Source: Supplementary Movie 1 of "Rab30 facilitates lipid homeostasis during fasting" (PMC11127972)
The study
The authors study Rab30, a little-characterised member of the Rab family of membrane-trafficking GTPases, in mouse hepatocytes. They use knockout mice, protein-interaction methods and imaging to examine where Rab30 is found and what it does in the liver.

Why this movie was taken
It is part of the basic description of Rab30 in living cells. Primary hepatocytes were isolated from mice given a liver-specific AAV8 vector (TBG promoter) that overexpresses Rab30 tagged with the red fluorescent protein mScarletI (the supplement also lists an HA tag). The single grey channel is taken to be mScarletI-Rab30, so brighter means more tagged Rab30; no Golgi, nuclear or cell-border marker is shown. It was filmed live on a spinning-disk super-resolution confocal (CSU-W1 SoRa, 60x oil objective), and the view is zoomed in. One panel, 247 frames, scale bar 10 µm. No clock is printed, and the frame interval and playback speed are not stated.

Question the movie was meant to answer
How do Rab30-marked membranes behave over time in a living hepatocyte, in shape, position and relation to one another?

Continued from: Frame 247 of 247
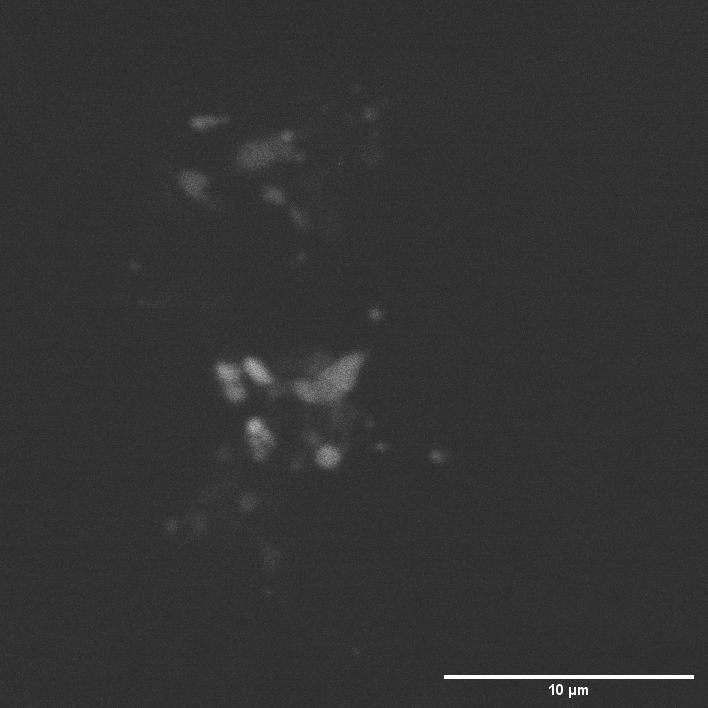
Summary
Rab30 is expected to mark membranes while GTP-bound and recruit effectors that tether, move or reshape them. In this hepatocyte, mScarletI-Rab30 sits on two lasting groups of organelles, surrounded by small carriers. The groups keep their places while their members change shape. In frames 16–47 one trio member is drawn into an arc toward the central cluster, and by frame 115 a compact oval has re-formed there. The large central body appears to fuse with its bright neighbour (frames 30–67) while extending a tubule, which reaches about 4 µm, then retracts two to three times faster than it grew, to a knob by frame 89. The body reabsorbs the knob by frame 177, so no scission is seen. A separate carrier, present beside the tubule before it retracted, lies against the knob by frame 115, outlasts it, and moves about 1 µm away by frame 228. By frame 247 the body is beaked and may be merging with a second neighbour. Microtubule motors probably supply the pulling force, but none is labelled. Real time is unknown, so durations and speeds per second cannot be given.

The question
Partly answered. Shape and position are clear: Rab30 organelles hold their general places but stretch, round up and form tubules (frames 1, 47, 89, 115, 177, 247), while some small carriers creep and others stay put. Relations between them are less certain. Lasting contact without merging is well supported by the trio, whose lobes are separate again in frames 115–247, and docking followed by departure by the carrier (frames 115–228). Fusion is likely in frames 30–67 and for an outlying pair of dots near frame 228, but only possible for the large body in frame 247. Division of an organelle is not shown. With one channel and one focal plane, overlap could mimic fusion or docking. The movie neither identifies the compartments nor shows that Rab30 causes these behaviours, since there is no control and the protein is overexpressed. In the paper's two companion movies, similar round Rab30 bodies crowd around nuclei beside the ceramide-stained Golgi, mostly without overlapping it, and Rab30 tubules link some of them.

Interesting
First, a long tubule is drawn out and then fully recovered. In other systems, motors pulling on a tubule scaffolded by proteins can build enough tension to cut it (PMC5576516); here the pull probably failed first. I am confident of the retraction and that the nearby carrier did not come from it. Test with labelled microtubules, nocodazole, dynamin inhibition and fast volumetric imaging.

Second, contact has different outcomes: one neighbour merges early, another touches for most of the movie before possibly merging, a carrier docks and leaves, and the trio stays distinct. Membrane identity or tethering factors may gate fusion. Confidence is moderate. Test with lumenal content mixing, photobleaching across contacts, Golgi, endosome and lysosome markers, and Rab30 GTP-locked and GDP-locked mutants.

Third, the large bodies mostly look filled, although a Rab should coat the cytosolic face. They could be packed membranes, unresolved vesicle clusters, or lysosomes holding the tag, since mScarlet stays fluorescent in lysosomes (PMC10085801). The merged body briefly shows a brighter rim around a dimmer core (frames 46–60), and the tubule is labelled, so at least some signal probably lies on membrane. Confidence is low. Test with correlative electron microscopy and endogenously tagged Rab30.

